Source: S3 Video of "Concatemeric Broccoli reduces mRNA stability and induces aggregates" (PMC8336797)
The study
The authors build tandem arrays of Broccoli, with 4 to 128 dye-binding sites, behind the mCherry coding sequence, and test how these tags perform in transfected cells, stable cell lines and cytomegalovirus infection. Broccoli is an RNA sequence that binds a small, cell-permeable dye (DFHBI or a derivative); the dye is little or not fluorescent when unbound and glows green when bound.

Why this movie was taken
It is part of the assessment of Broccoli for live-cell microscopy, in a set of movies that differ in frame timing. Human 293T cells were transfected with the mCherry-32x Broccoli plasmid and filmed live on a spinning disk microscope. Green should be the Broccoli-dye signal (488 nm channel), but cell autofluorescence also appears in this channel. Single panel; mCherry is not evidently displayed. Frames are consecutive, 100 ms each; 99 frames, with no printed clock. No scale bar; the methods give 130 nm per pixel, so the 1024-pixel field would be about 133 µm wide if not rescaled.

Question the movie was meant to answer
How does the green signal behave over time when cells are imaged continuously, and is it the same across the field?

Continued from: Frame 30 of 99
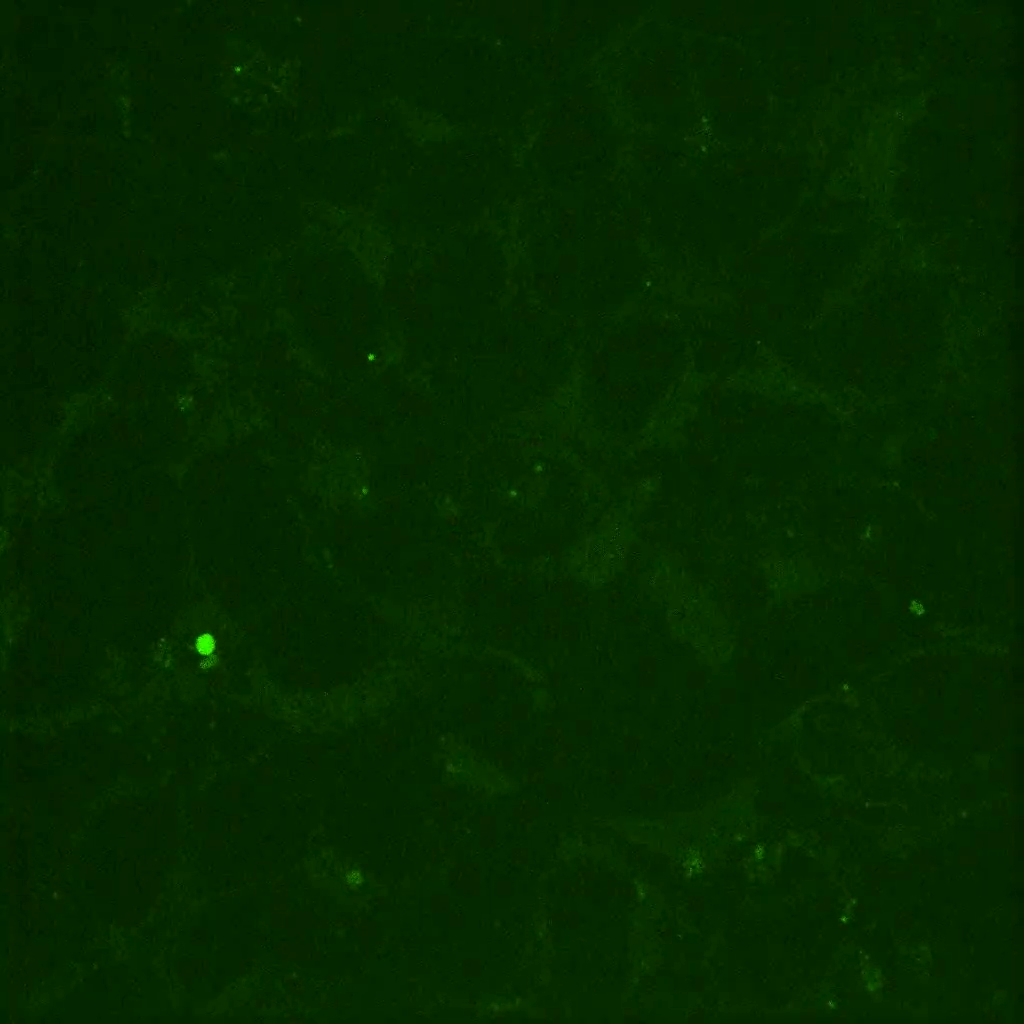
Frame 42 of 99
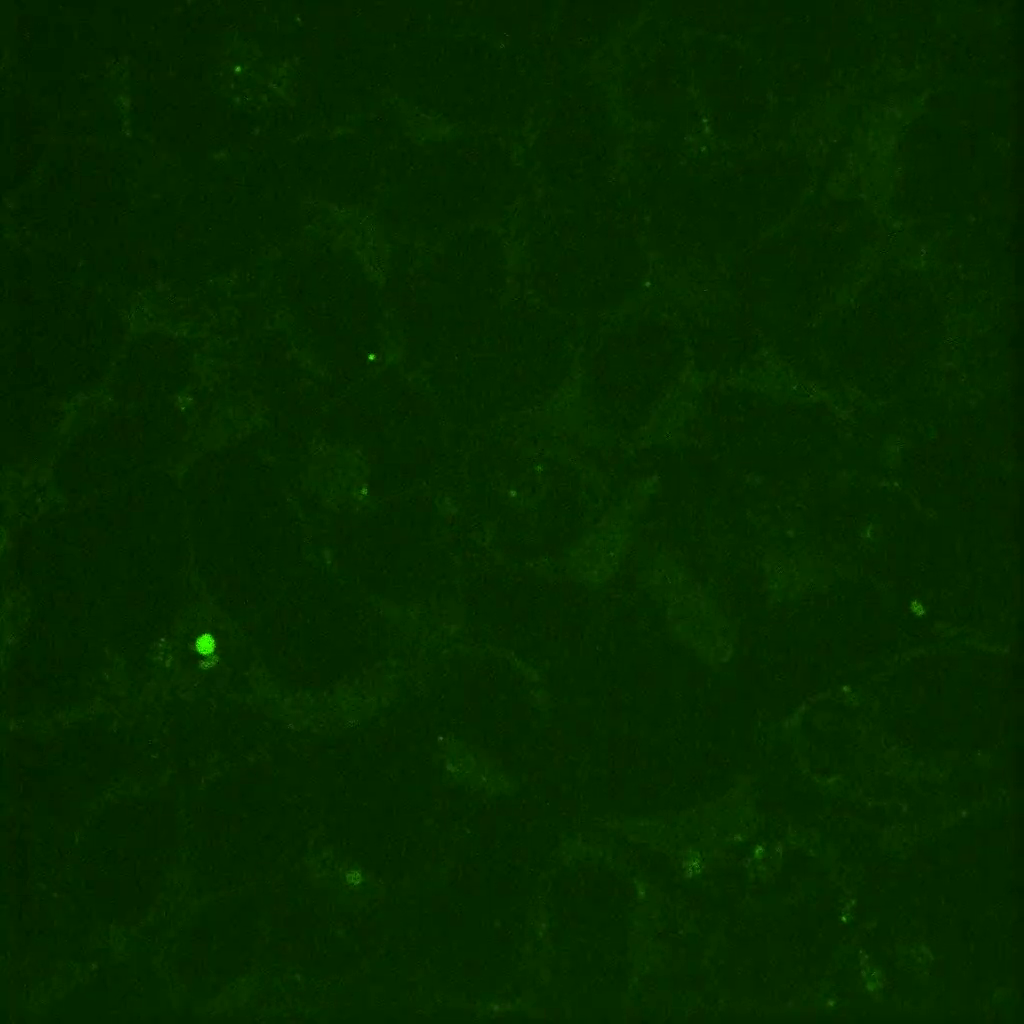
The longer-lived emitters keep losing fluorescence slowly and unevenly, at about 4.1 s into continuous exposure. The upper of the two softer puncta over the central cell's presumed nucleus is weaker and the lower one slightly so, and several small granules elsewhere have also dimmed in place. The isolated spot doesn't weaken further and may regain a little, so focus or compression probably added to its earlier drop. The larger granule clusters persist, which still fits mostly autofluorescent material.

The fast-fading puncta stay dark for another 1.2 s, so any fresh dye binding Broccoli still leaves no detectable signal under this light. Slower exchange, or RNA that is intact but dark, remains possible.

A small spot beside a diffuse cytoplasmic patch below the central cell, only faintly visible before, brightens by about half in the last few exposures. It lies away from the faded puncta, so a granule drifting into focus is likelier than Broccoli relighting. The diffuse cytoplasm shows no consistent decline, again suggesting mostly background.

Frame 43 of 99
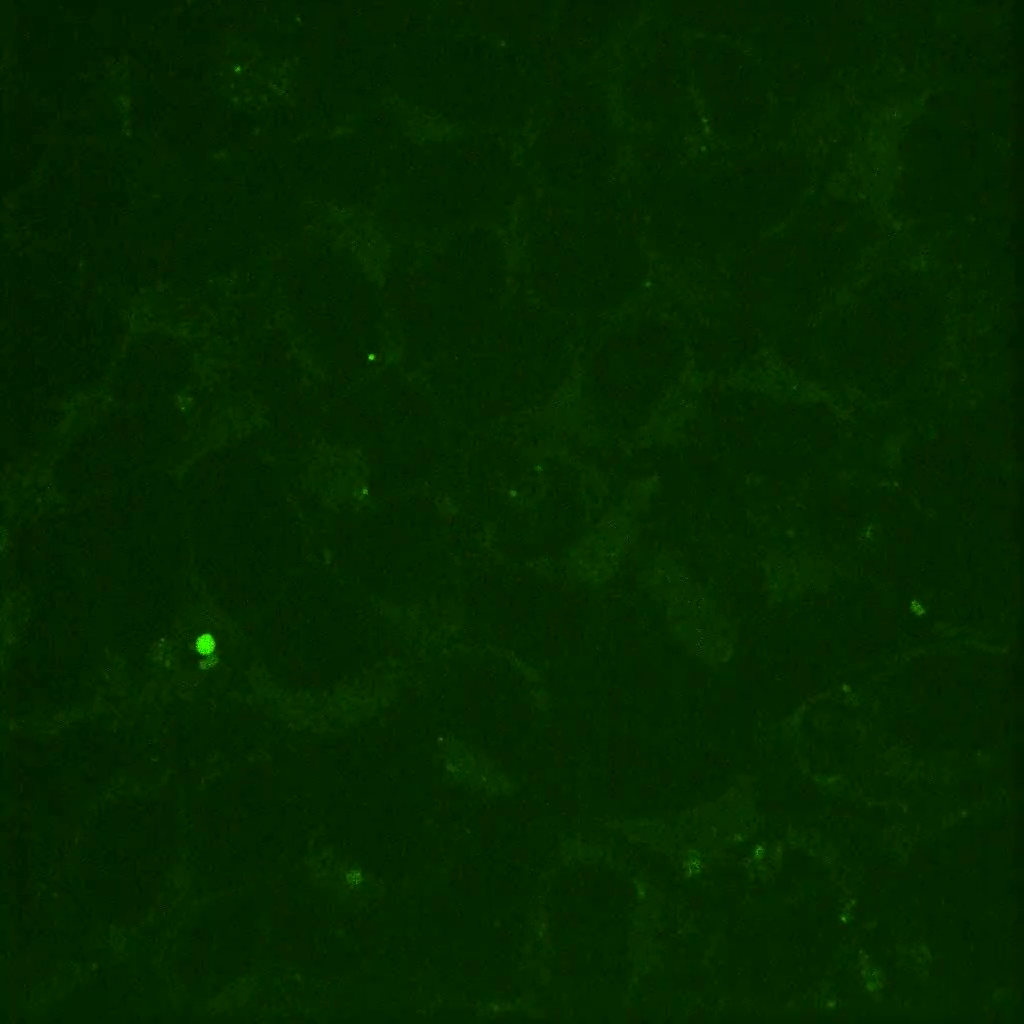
The cells show no clear biological change over this 100 ms step, about 4.2 s into continuous exposure. The central cell's fast-fading puncta stay dark, so if they carry Broccoli, light-driven dye loss still outpaces any rebinding the camera could detect.

The two softer puncta over the presumed nucleus, the isolated spot and the granule clusters in neighbouring cells all hold their places, as expected of the slower-bleaching, probably autofluorescent population. Some clusters and the diffuse cytoplasm look a little weaker or differently textured, but they change together across unrelated cells in one exposure, which points to compression rather than a sudden loss of dye or RNA.

The small spot that brightened below the central cell is still there in the same position, so it is probably a real particle rather than one-frame noise. Its persistence doesn't show whether it drifted into focus or what it contains.

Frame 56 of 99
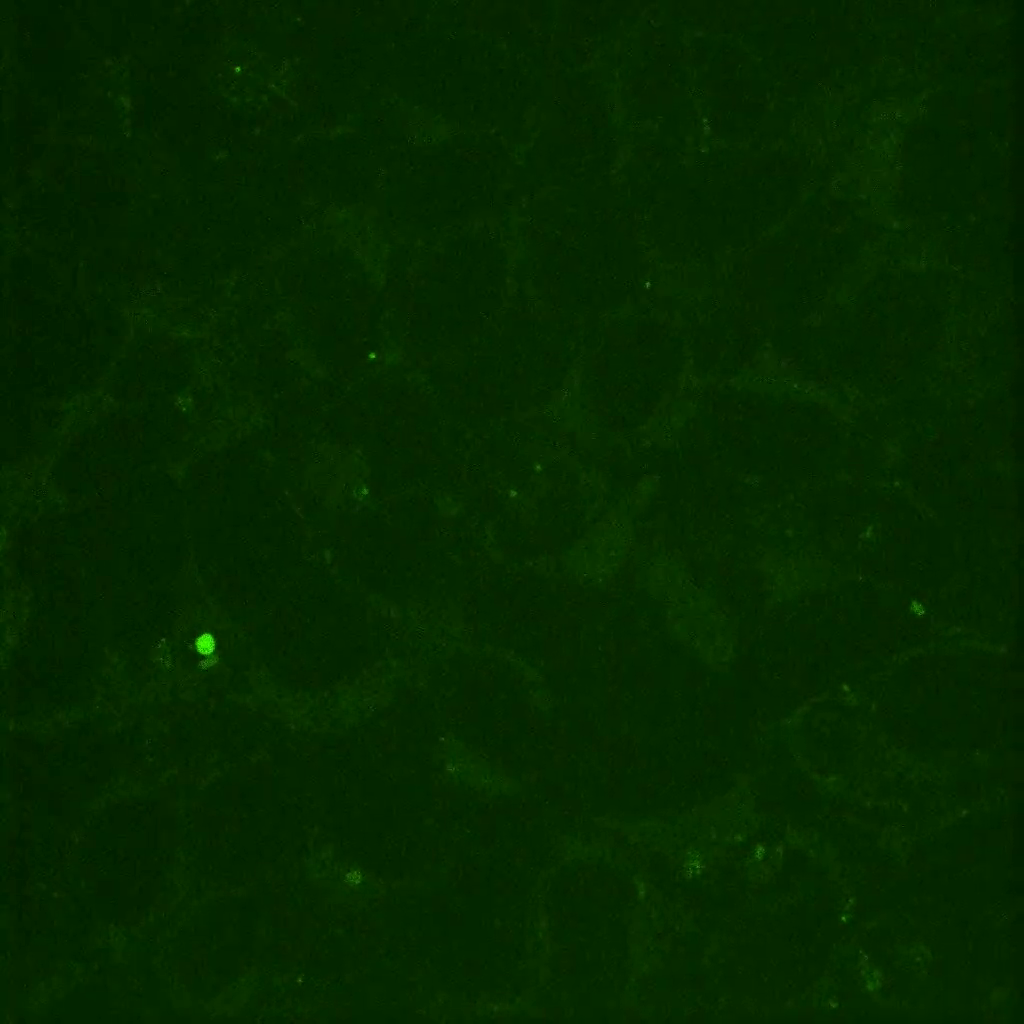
The longer-lived emitters stay close to their recent level, with at most slow loss, now about 5.5 s into continuous exposure. The spot just left of the central cell and some granules in the upper cells weaken a little in place, while larger granule clusters toward the lower right change less. This suits a slowly bleaching, probably autofluorescent population with differing photostability. The isolated spot outside the central cell, already down by about a third to two fifths since the start, first brightens slightly and then fades gradually over this interval. Focus or compression could cause such a swing, so it isn't clear bleaching.

The two softer puncta over the presumed nucleus hold steady, each at roughly two thirds to three quarters of its starting signal.

The central cell's fast-fading puncta stay dark for another 1.3 s, so if they carry Broccoli, rebinding still restores no detectable signal under this light. The spot below the central cell is weaker again but has not moved appreciably, leaving its identity open.

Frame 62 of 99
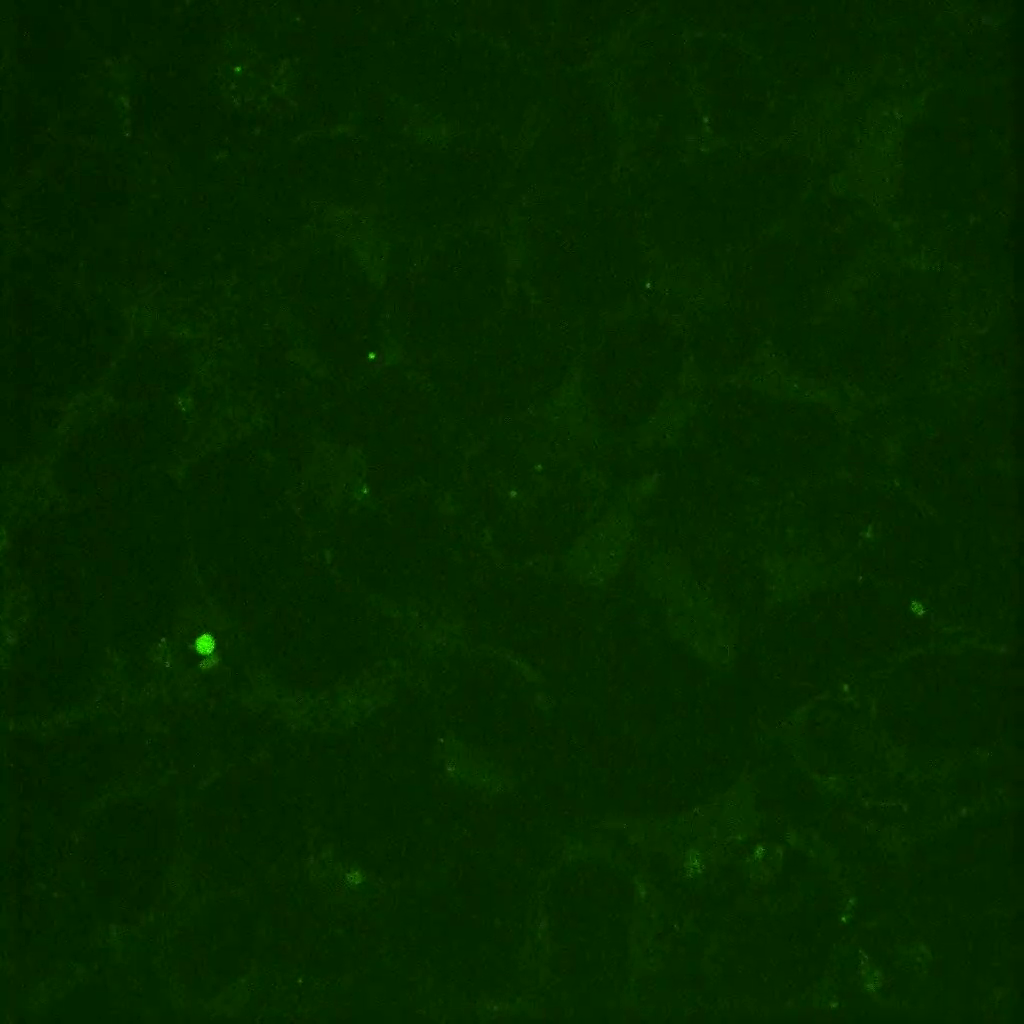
The cells show no clear biological change over this 0.6 s, about 6.1 s into continuous exposure. The central cell's fast-fading puncta stay dark, now for more than 4 s since they neared background. If they carry Broccoli, any rebinding of fresh dye under this light remains below detection on a timescale of seconds, though only a dark pause could show whether the RNA is still there to be relit.

The longer-lived emitters hold their places. The two softer puncta over the presumed nucleus and the small granules near them vary from exposure to exposure without a steady trend. The isolated spot outside the cell brightens by nearly a third in a single exposure late in the interval, back to its level of about 1.5 s earlier. Bleaching is not undone in this way, so its preceding fade was probably compression or focus. The diffuse cytoplasm stays level, apart from texture changes that compression can produce, again as expected of mostly background rather than dispersed tagged mRNA losing dye.

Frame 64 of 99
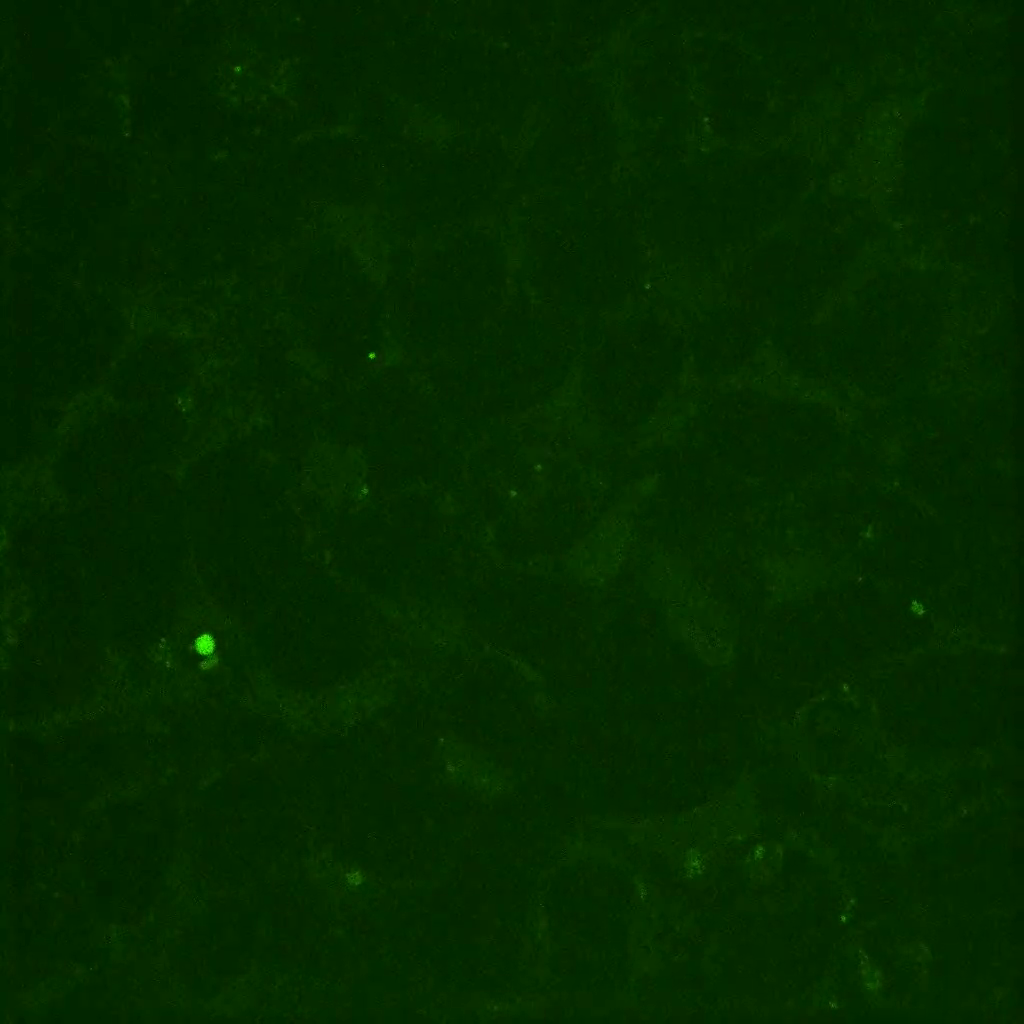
The cells show no clear biological change over this 0.2 s, about 6.3 s into continuous exposure. The central cell's fast-fading puncta stay dark, so if they carry Broccoli, dye rebinding remains undetectable under this light, and 0.2 s adds little to that test.

The two softer puncta over the presumed nucleus, the isolated spot outside the cell and the larger granule clusters toward the lower right all hold their places, as expected of the slower-bleaching, probably autofluorescent population. Several of the smallest granules in unrelated cells, including those in the upper cells, look weaker in the last exposure alone. Because the background becomes smoother and slightly lighter across the whole field at the same moment, compression explains this better than sudden bleaching. Only dimming that persists in later exposures should count as dye or fluorophore loss.

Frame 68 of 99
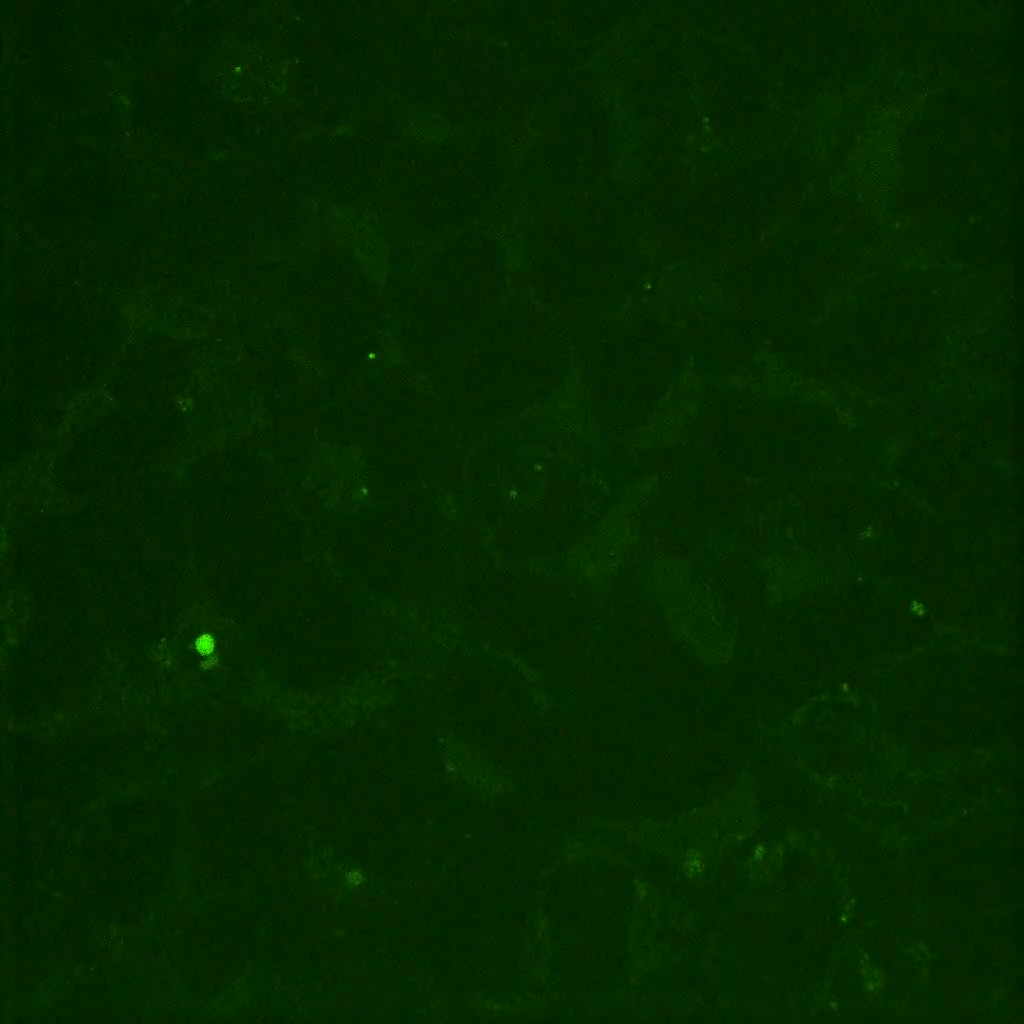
The cells show no clear biological change over this 0.4 s, about 6.7 s into continuous exposure. The central cell's fast-fading puncta stay dark in every exposure. If they carry Broccoli, light-driven dye loss still holds them below detection, whether or not the RNA remains.

The two softer puncta over the presumed nucleus keep their places and vary slightly without a trend, as does the small granule in the neighbouring cell above and to the right. The small granules in the upper cells also remain visible in the later exposures with no steady further loss, so their sudden weakening in the last interval does not look like the start of rapid bleaching. The isolated spot and the larger clusters toward the lower right persist too, in line with a slower-bleaching, probably autofluorescent population. The diffuse cytoplasm changes only in texture, field-wide, which compression explains better than dispersed tagged mRNA losing dye.

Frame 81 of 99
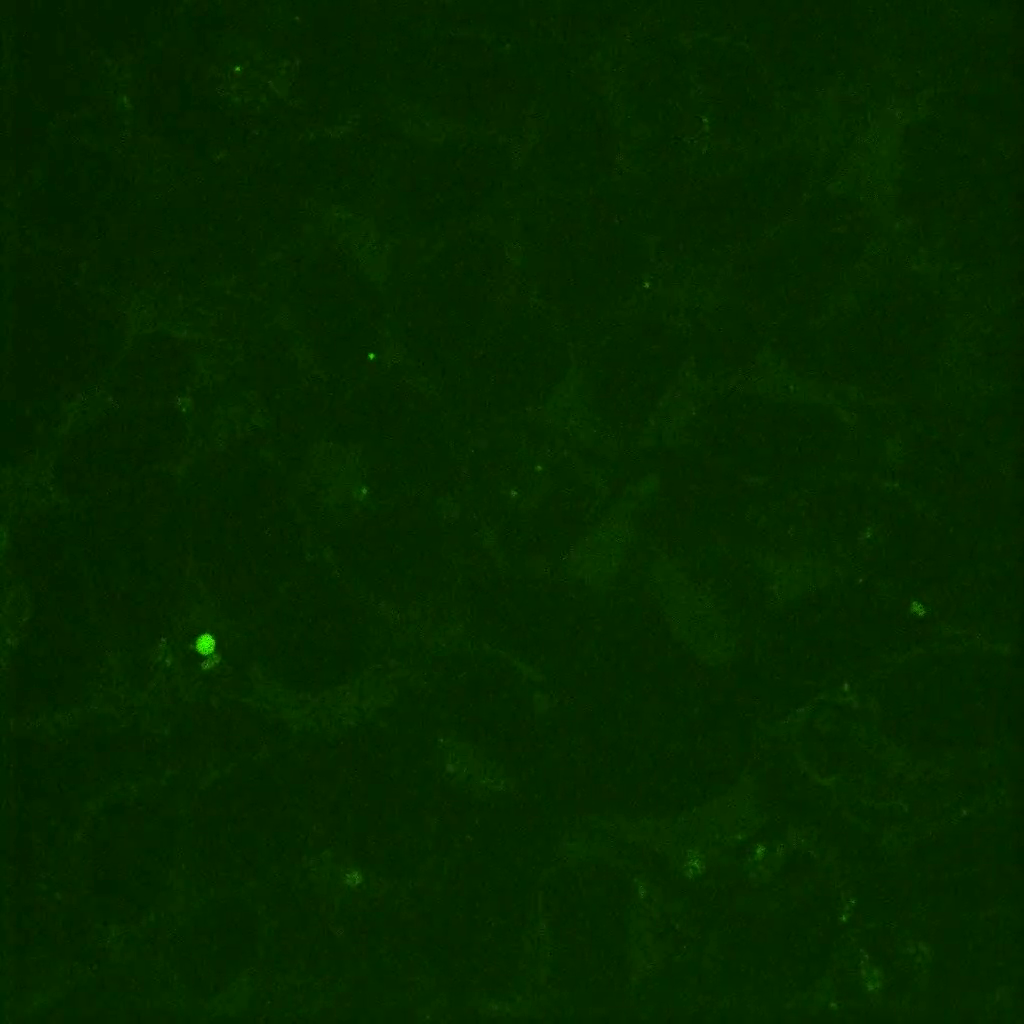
The cells remain close to a steady state over this 1.3 s, about 8.0 s into continuous exposure. The central cell's fast-fading puncta have now stayed near background for roughly 6 s without relighting. If they carry Broccoli, dye is not being replenished to a detectable level under this light, perhaps because each newly bound dye is soon switched off or because usable dye has been depleted locally. Neither possibility requires loss of the mRNA, and bleached vesicles would look the same.

The lower of the two softer puncta over the presumed nucleus ends slightly weaker, and the small granule in the cell above and to the right also looks fainter. That granule brightens and dims between exposures, so steady bleaching isn't established by this interval. The isolated spot and larger granule clusters persist in place, still consistent with a more photostable, probably autofluorescent population. The diffuse cytoplasm shows no sustained decline.

